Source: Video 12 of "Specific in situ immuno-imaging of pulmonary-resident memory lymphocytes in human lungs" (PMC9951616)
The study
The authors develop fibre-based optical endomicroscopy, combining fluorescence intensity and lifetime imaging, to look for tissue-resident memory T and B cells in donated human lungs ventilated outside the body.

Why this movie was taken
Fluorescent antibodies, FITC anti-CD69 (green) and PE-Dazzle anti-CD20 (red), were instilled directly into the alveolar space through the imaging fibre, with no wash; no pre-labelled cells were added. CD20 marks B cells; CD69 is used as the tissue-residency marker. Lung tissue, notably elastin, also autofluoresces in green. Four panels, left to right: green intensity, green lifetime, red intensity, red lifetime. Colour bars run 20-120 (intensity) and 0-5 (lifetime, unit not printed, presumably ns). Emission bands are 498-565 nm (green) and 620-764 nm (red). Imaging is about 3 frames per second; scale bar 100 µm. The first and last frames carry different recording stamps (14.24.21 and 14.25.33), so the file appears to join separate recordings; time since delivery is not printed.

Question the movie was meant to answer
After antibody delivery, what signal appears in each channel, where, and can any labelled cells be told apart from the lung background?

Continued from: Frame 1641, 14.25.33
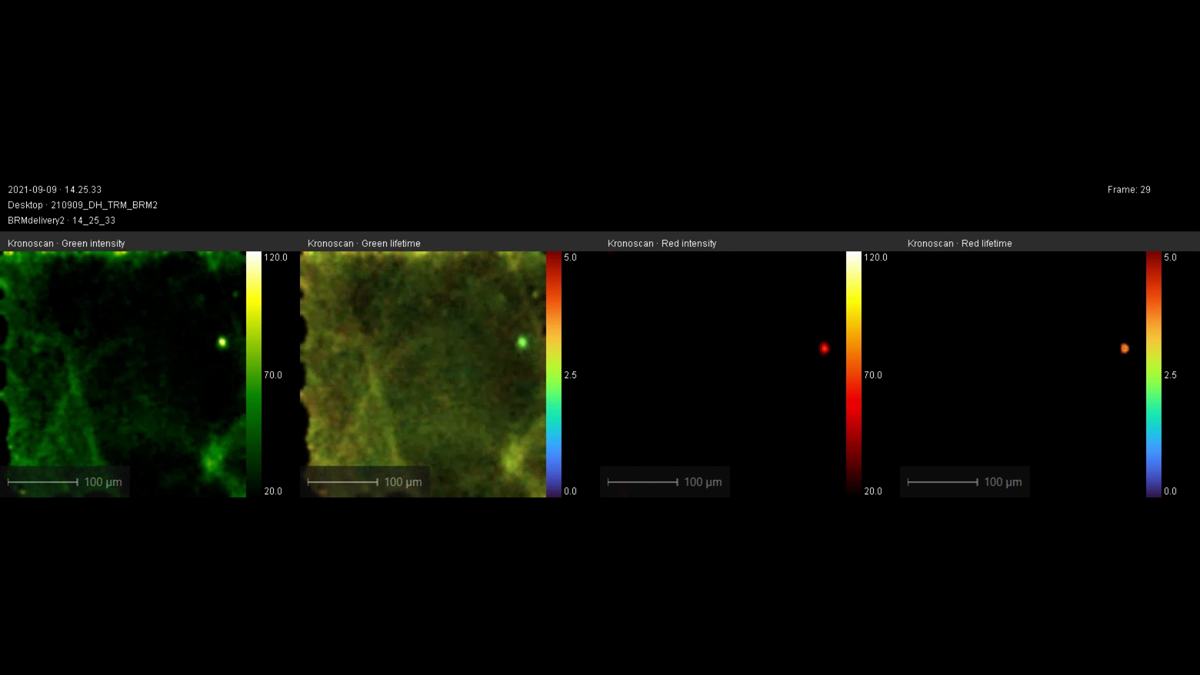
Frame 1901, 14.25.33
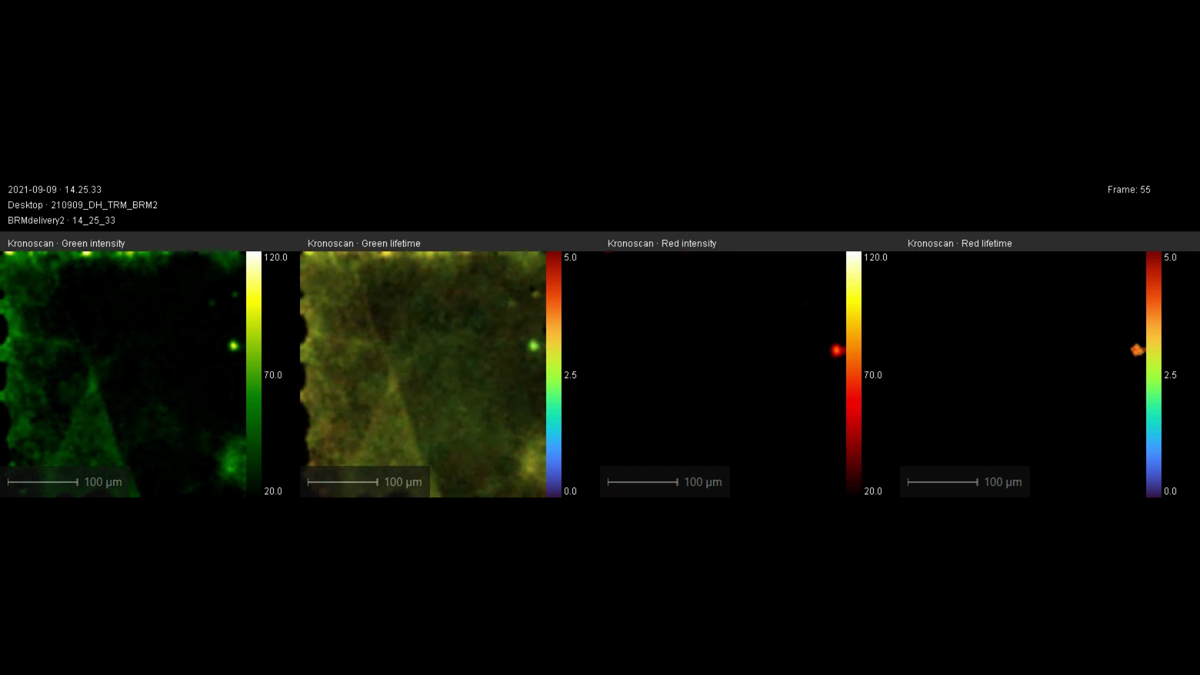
The suspected cell and alveolar walls are slowing together, probably as a breath or probe movement settles. Over roughly nine seconds the cell shifts about 18 µm, nearly half of it in the first second or so, then almost stops. The bright strand patch nearest it moves by almost the same amount, while the wedge further off follows the same timing but travels about 25–30 µm, so the tissue deforms unevenly with distance from the cell. Shared deceleration favours passive transport with attachment; residency remains untested.

The wedge sharpens into a triangular sheet with a thin strand from its apex, probably septum meeting other walls.

The cell's FITC-band core dims gradually. Its PE-Dazzle-band signal brightens briefly early on, then settles near its starting level with a somewhat broader spot, its lifetime still near 3.6–3.9. A gradual loss of focus would dim the core and broaden the spot, so antibody exchange need not be invoked.

The faint FITC-band neighbour is still about 70 µm away and moves alongside, without clear PE-Dazzle-band signal. A CD69-positive T cell, a dim macrophage or debris remains possible.

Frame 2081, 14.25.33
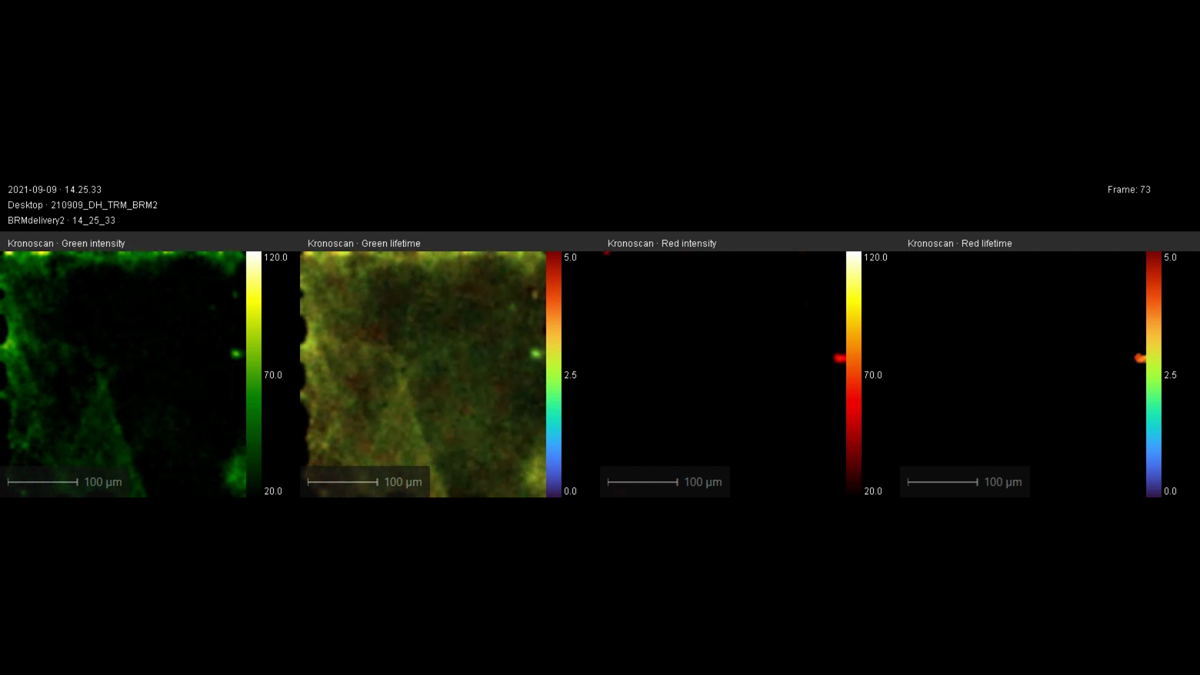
The suspected cell moves in two small passive steps with a pause between them, as expected if residual breathing or probe pressure is still nudging settled tissue. It shifts roughly 9 µm in the first two seconds, holds within about 2 µm for the next two or three, then slides about 6 µm toward the field edge. The bright strand patch nearest it makes a similar early shift, whereas the septal wedge moves about 12–15 µm sideways toward the cell, much of it while the cell shows little sideways motion. The tissue between them is therefore probably deforming, with the cell attached nearer the patch.

The cell loses about a quarter of its displayed FITC-band brightness in a single exposure, at the moment of its first step. So abrupt a loss fits a change in contact depth, not bleaching or antibody release. Its PE-Dazzle-band signal is unchanged at that step and declines modestly later, with lifetime still about 3.6–3.9, so the two bands need not share the same focus. The final flattened spot touches the field edge, so clipping or motion is likelier than a real shape change. The faint neighbour remains about 70 µm away for at least the early part. Neither identity nor residency is clearer.

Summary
In this ventilated human lung, elastin-rich walls move against the fibre while instilled anti-CD69-FITC and anti-CD20-PE-Dazzle can bind accessible cells. The stamps name three recordings, so they do not time events within each.

In 14.24.21 (frame 65), a FITC-band flood, probably unbound antibody, hides the tissue. The fluid then leaves within one exposure, and by frame 82 a compact suspected cell shines in both bands against fibrous tissue. In 14.25.07 (frame 36), a similar object, perhaps the same cell, persists through changing haze and passive slides. After the fibre tip jumps to another site, frame 83 shows a dual-signal object, about 15 µm across, beside thin walls that are probably alveolar. It almost certainly continues into 14.25.33, drifting with slowing, unevenly deforming tissue to the field edge (frame 73).

Ventilation or probe movement probably drives this motion. No crawling, binding or antibody release is visible, and tissue residency is untested. The fixed spot at the field edge is a fibre mark, present before antibody delivery too.

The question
The movie answers partly. The FITC band shows diffuse fluid signal (frame 65), elastin-like strands and walls, and compact spots (frames 82, 83). The PE-Dazzle band is nearly empty once fluid leaves, except for a few compact objects and a faint glow at the field rim. A suspected cell can therefore be told apart from background: most clearly by PE-Dazzle-band intensity, and by a FITC-band lifetime near 2.3–2.4, shorter than the 2.6–2.8 of most surrounding tissue. Bright strands without PE-Dazzle-band signal argue against simple spillover. Frames 82 and 83 show this best; frame 36 is weaker.

The PE-Dazzle-band lifetime is not a signature: it wanders between about 3.2 and 4.2. It is also longer than the roughly 2–3 seen for most compact objects in the authors' movies of cells stained with these two markers before imaging, although those come from another session. Before its closing flood, the baseline movie shows no comparable compact PE-Dazzle-band object in tissue, which favours antibody, but it samples few sites. A dual-signal object with similar lifetimes appears in the same day's movie after anti-CD69 and anti-CD103, without anti-CD20, about 35 minutes earlier. Carry-over of those antibodies therefore needs excluding if the same lung was used. A CD69-positive B cell is plausible, but autofluorescent macrophages, nonspecific uptake and antibody clumps are not excluded.

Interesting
First, the dual-signal object stays in tissue through repeated slides, yet can move separately from the nearest visible wall (after frame 83). It may adhere to a face-on septum or sit loosely above it. Passive transport is fairly certain; the attachment site is not. Depth imaging during a breath-hold and gentle flushing, then sectioning the same site, could test this.

Second, a faint FITC-band spot keeps about 65–70 µm from the suspected cell from 14.25.07 (frame 80) into 14.25.33, so both probably ride the same tissue. It looks FITC-only in 14.25.33, but gave weak PE-Dazzle-band signal earlier (frames 80–82 and 93–94). A CD69-positive T cell near a B cell is conceivable with low confidence; a dim cell or particle weak in both bands fits at least as well. Adding anti-CD3, with isotype controls, would test it.

Third, the object's two bands usually fade together as tissue slides, in 14.25.07 before the jump and over 14.25.33 as a whole. Yet near the end (14.25.33, about frame 58) its FITC-band signal drops by about a quarter in one exposure while its PE-Dazzle-band signal does not change. Focus differences between bands are likeliest; surface antibody versus internalised antibody or autofluorescence is possible, with low confidence. Single-stain and blocked controls, and confocal staining for CD20, CD69 and macrophage markers, would separate these.

